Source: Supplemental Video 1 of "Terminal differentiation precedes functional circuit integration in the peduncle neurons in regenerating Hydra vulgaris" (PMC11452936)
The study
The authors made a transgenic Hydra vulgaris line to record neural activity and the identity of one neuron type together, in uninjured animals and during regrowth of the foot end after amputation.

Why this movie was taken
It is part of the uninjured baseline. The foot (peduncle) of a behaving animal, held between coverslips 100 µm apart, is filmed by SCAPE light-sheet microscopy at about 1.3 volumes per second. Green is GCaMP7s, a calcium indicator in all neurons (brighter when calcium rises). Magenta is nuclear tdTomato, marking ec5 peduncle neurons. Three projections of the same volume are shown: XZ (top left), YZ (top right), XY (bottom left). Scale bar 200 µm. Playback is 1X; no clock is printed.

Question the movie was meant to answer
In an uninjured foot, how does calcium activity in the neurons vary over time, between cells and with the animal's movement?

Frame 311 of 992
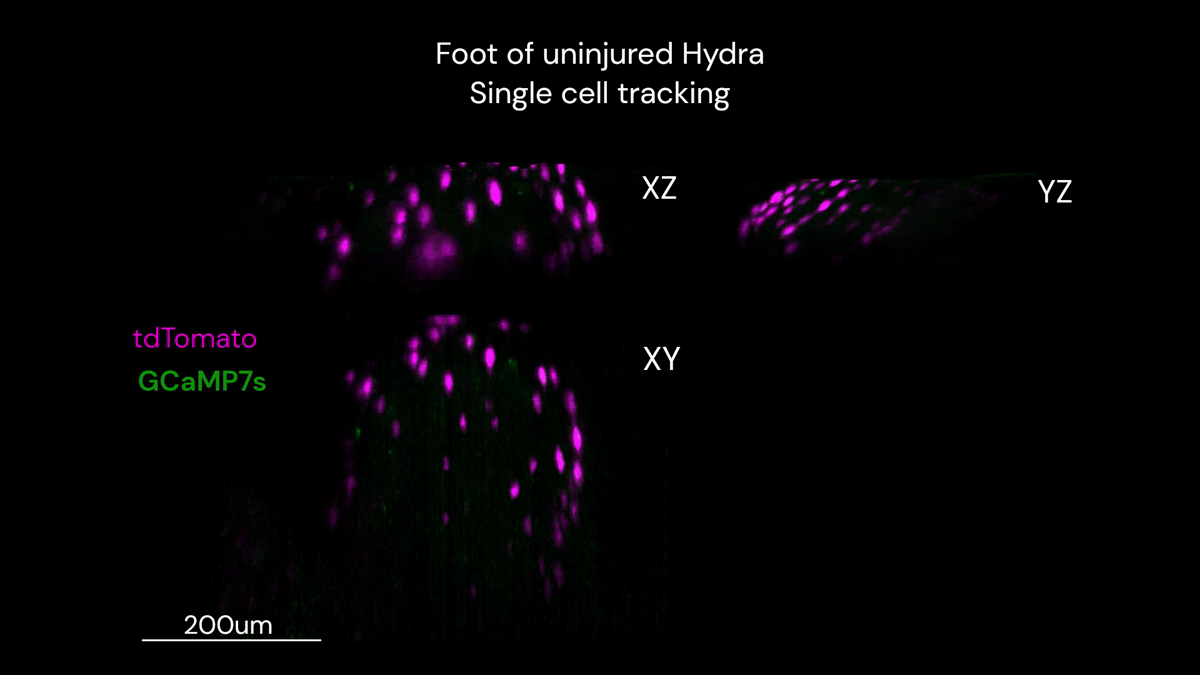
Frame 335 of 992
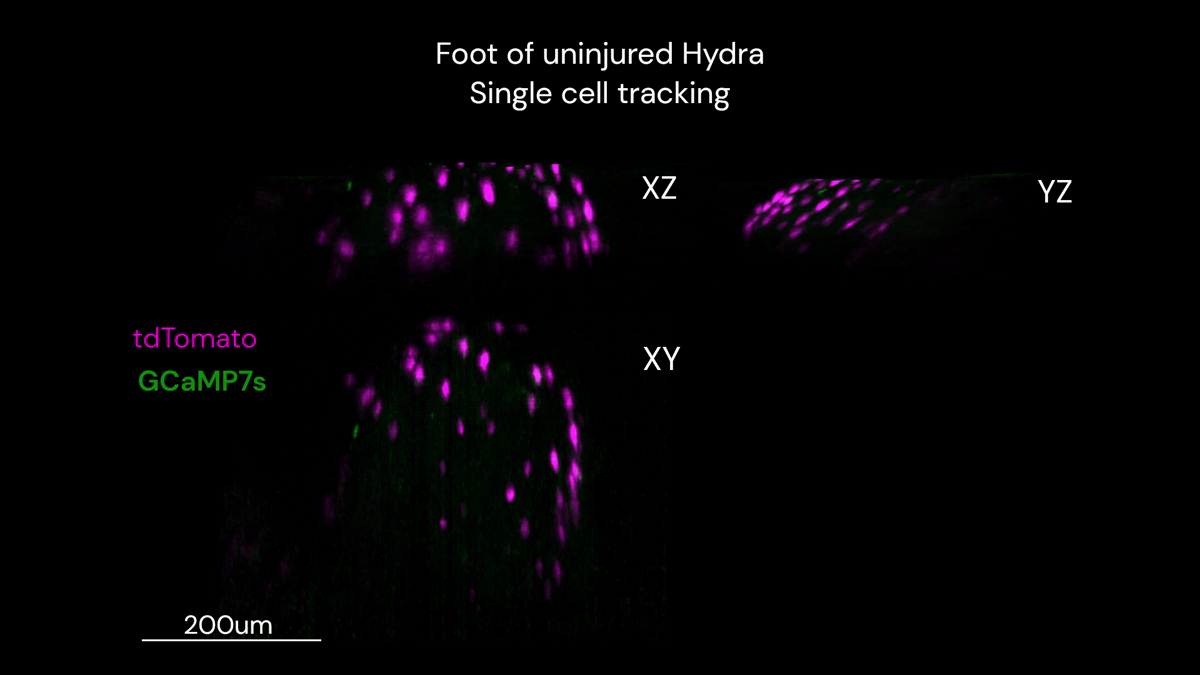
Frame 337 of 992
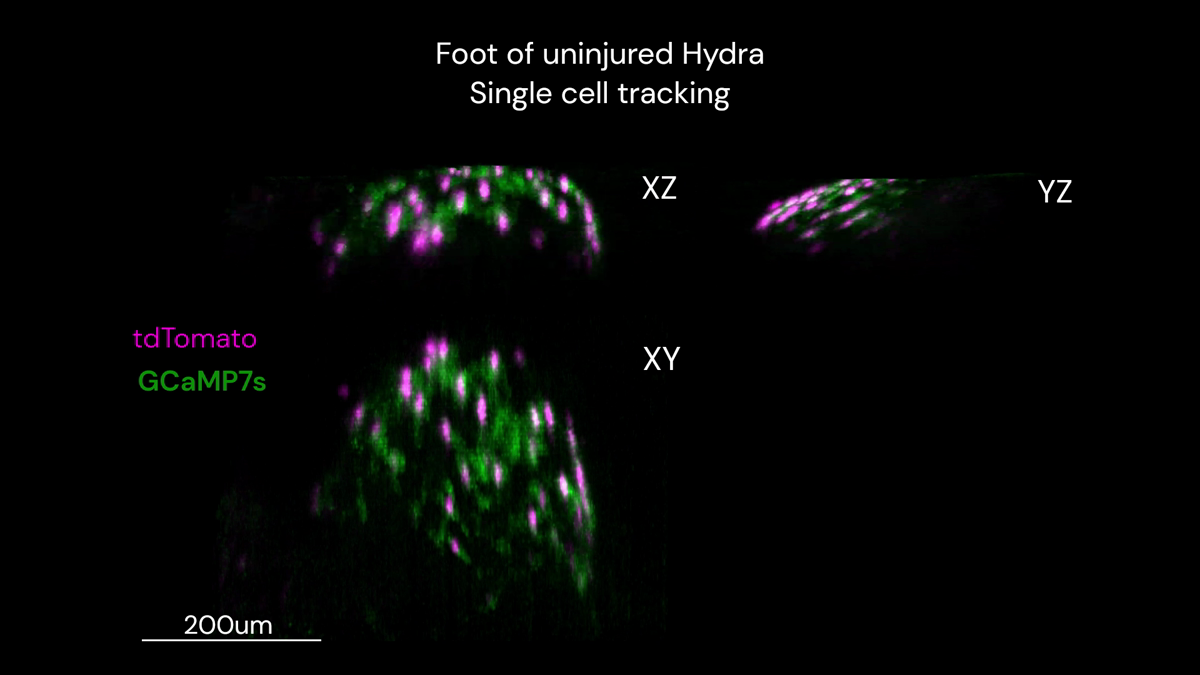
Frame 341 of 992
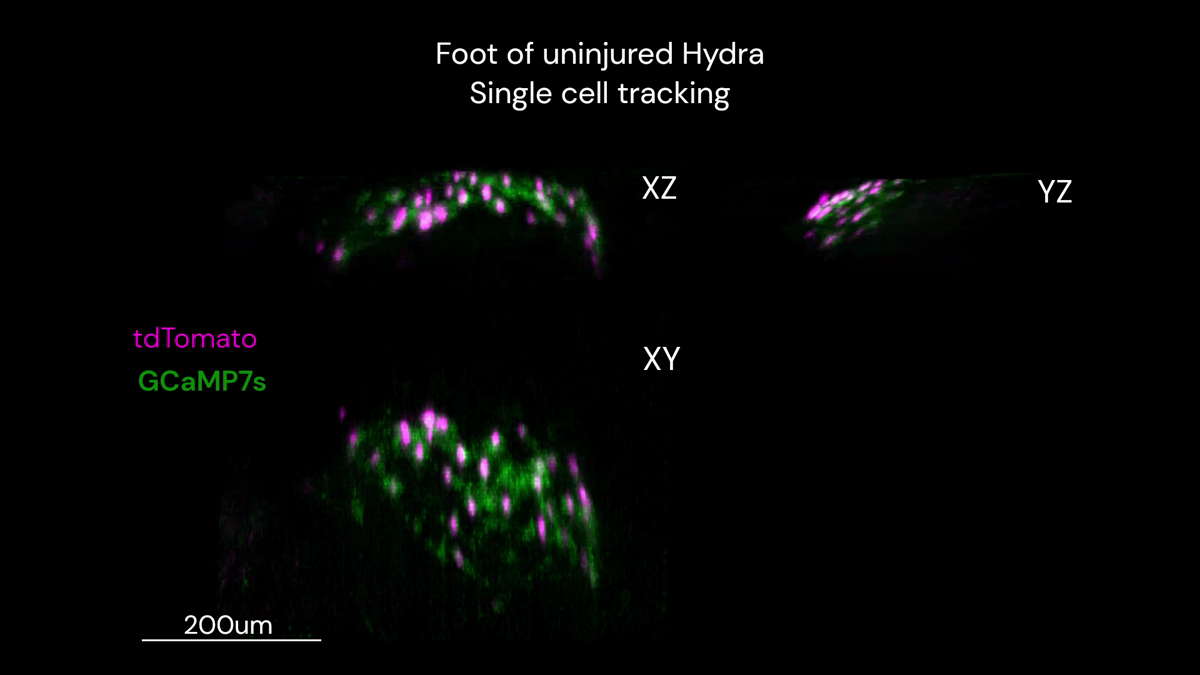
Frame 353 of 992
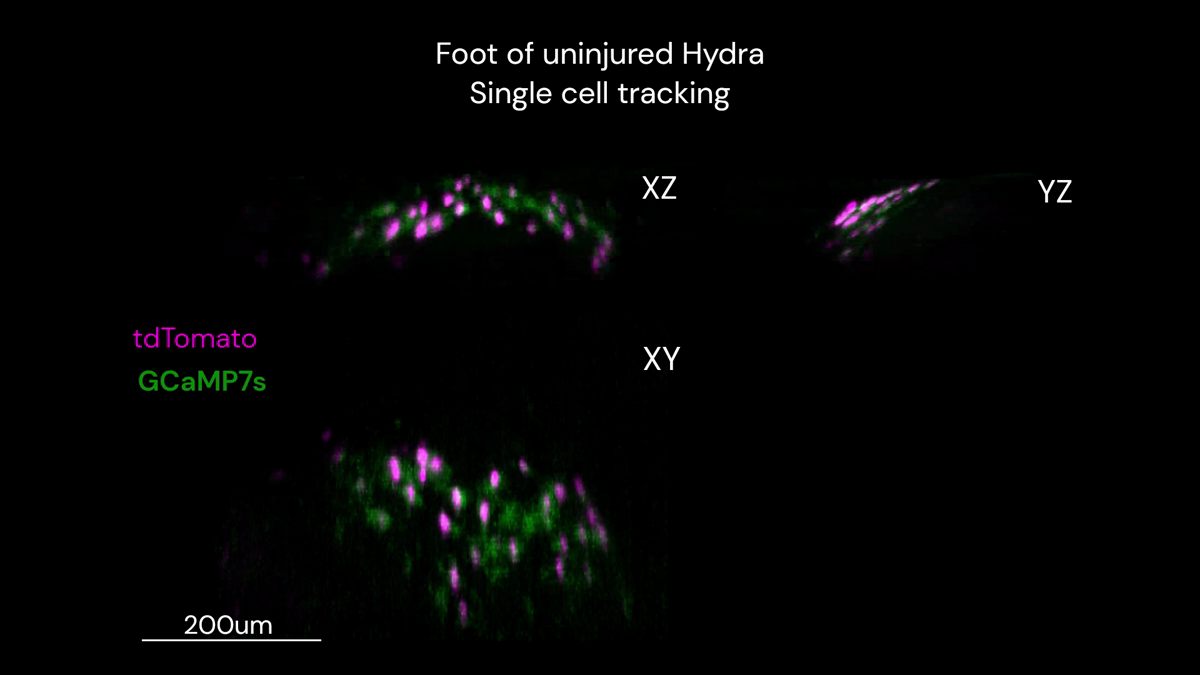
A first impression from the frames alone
A tdTomato-negative cell at nearly the same flank position is active in all three elongated phases and not evident during ec5 bursts. The frames show a compact GCaMP7s spot without tdTomato about one nucleus-spacing above the flank ec5 group at 255-335. A spot with a similar relation to those nuclei and a similar shallow XZ position appears at 651-679 and again at 934-991 (a fainter one at 849). The notes treat these as scattered non-ec5 events. They could instead be one neuron that repeatedly fires while the foot is long and ec5 is quiet, which would suggest a foot neuron in rough antiphase with the contraction circuit. Other work describes an ectodermal network (RP1) active in elongation, so RP1 is a candidate, but identity is inference. Burst brightness could hide the spot, so absence during bursts is not secure.

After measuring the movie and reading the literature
One unlabelled foot cell lights between contraction bursts
In one resting Hydra foot, a small cell without the marker of the main contraction neurons lights up for about 3 to 27 seconds at a time in each of three quiet periods, but in fewer than half of the frames examined, so it is not shown to alternate with the contraction circuit.

The peduncle nerve net fires in bursts as the foot contracts and falls almost silent as it re-extends. The first reader proposed that one cell without the ec5 marker fires in each quiet phase, in rough antiphase.

What could not be tested comes first. Bright neighbours hide the cell's place in both bursts examined, so 0 of 2 bursts say whether it is silent then. Projections do not allow a depth-corrected trace, and no marker identifies the cell.

What is seen is a compact green, red-negative spot on one flank, on in 3 of 3 quiet phases but in 118 of 270 traced frames. Its mean position relative to one ec5 nucleus agrees within about 4 um across phases, and within about 7 um for a second nucleus. The authors' colour-coded tracks give the reference nucleus the same identity throughout. The spot travels about 84 um with the tissue, so it is not dirt on the glass. One cell is the best reading. A faint spot at 849 does not register well.

Whether it switches physiologically is less sure. In the second phase the reference nucleus stays equally bright while the spot appears and fades. In the first and third phases the nucleus is brighter when the spot is on (71 against 53; 61 against 43), so visibility may contribute.

Antiphase is not shown. The cell is dark in much of the re-extension although ec5 is already quiet, dark for about 20 s before the third burst, and bright just before the second. Its correlation with whole-field green is 0.04, 0.23 and 0.55, and with two ec5 nuclei it changes sign between phases; none is consistently negative.

RP1 is possible but not favoured. RP1 is described as an ensemble linked to elongation (PMC8528277). A second unlabelled spot near the foot centre is absent in the first phase, covaries with the flank cell in the second (0.82, autocorrelated), and is unrelated in the third (0.001). The second phase alone would suit a shared event.

The source paper describes unlabelled neurons only as contraction partners and traces only ec5 cells here. Its Fig. 2d already shows some ec5 traces rising between bursts, so uneven quiet-phase activity is not special to this cell. Neurons active outside contraction bursts are known. What remains new is one cell in one animal, not described in the source. That it is a neuron is inferred from the promoter; its cause and function are untested.

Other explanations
1. Visibility (flank turning or changing depth). For: landmark red higher when on in 2 of 3 phases; other flank nuclei come into view at 311-335 and 945-991. Against: P2. Depth estimate of N4 in XZ was noisy and inconclusive. About 0.25.
2. RP1 neuron. For: quiet-phase activity, no tdTomato. Against or unhelpful: RP1 acts as an ensemble (PMC8528277); a second unlabelled spot near the centre was on in 0 of 68 frames in P1, 72 of 111 in P2, 75 of 91 in P3; r with the flank cell -0.40 (p=0.06), 0.82 (n=37), 0.001 (autocorrelated). P2 does favour a shared event. No marker, and about 1 volume/s cannot resolve spikes. About 0.1.
3. Antiphase with ec5: 3 phases with partial occupancy, bursts masked. About 0.1.
4. Different cells at similar places: offsets to N4 agree, to N3 less tightly. About 0.12.
5. Non-neuronal cell expressing GCaMP: not tested. About 0.15, overlaps with the best explanation.
6. Debris: fixed debris refuted; a tissue-borne autofluorescent particle is not excluded, about 0.05.

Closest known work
Nearest: PMC8528277 (opened, passages), single-neuron tracking giving non-overlapping CB, RP1 (elongation) and RP2 (independent) ensembles. Same: neurons outside CB active at other times. New here: only that one tdTomato-negative cell in an uninjured foot shows long on periods between bursts in one recording. PMC8144215 (opened, passages): ec5 and ec1A are separate coactive motor circuits; cites Dupre and Yuste's classes CB, STN, RP1, RP2 and Others. PMC8324302 (opened, passages): oral and aboral networks. PMC10907378 (opened, passages): nuclear tdTomato plus GCaMP7s tracking, no match in passages read. PMC5423359 (tried as the original network paper; not available). PMC7452734, PMC13004499: search hits only.

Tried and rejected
Lab-fixed debris: refuted by 84 um of travel. Clipping at the top of the volume: not seen in XZ. First XZ crop missed the spot because it started too low. N4 depth in XZ: on/off medians 183/192, 204/194, 193/197 px, hit window limits, not used. Following the cell into bursts failed; a green, red-negative body near (360,505) at frame 337 is about 40 px off, probably another cell, but not proven. Image correlation with Videos 2/3 was only about 0.5-0.6 because of layout shift; sameness rests on nuclei and bursts by eye. Correction on re-check: an earlier draft gave 6 s as the shortest on period (it is about 3 s) and named only P3 as having brighter landmark red when on (P1 does too).

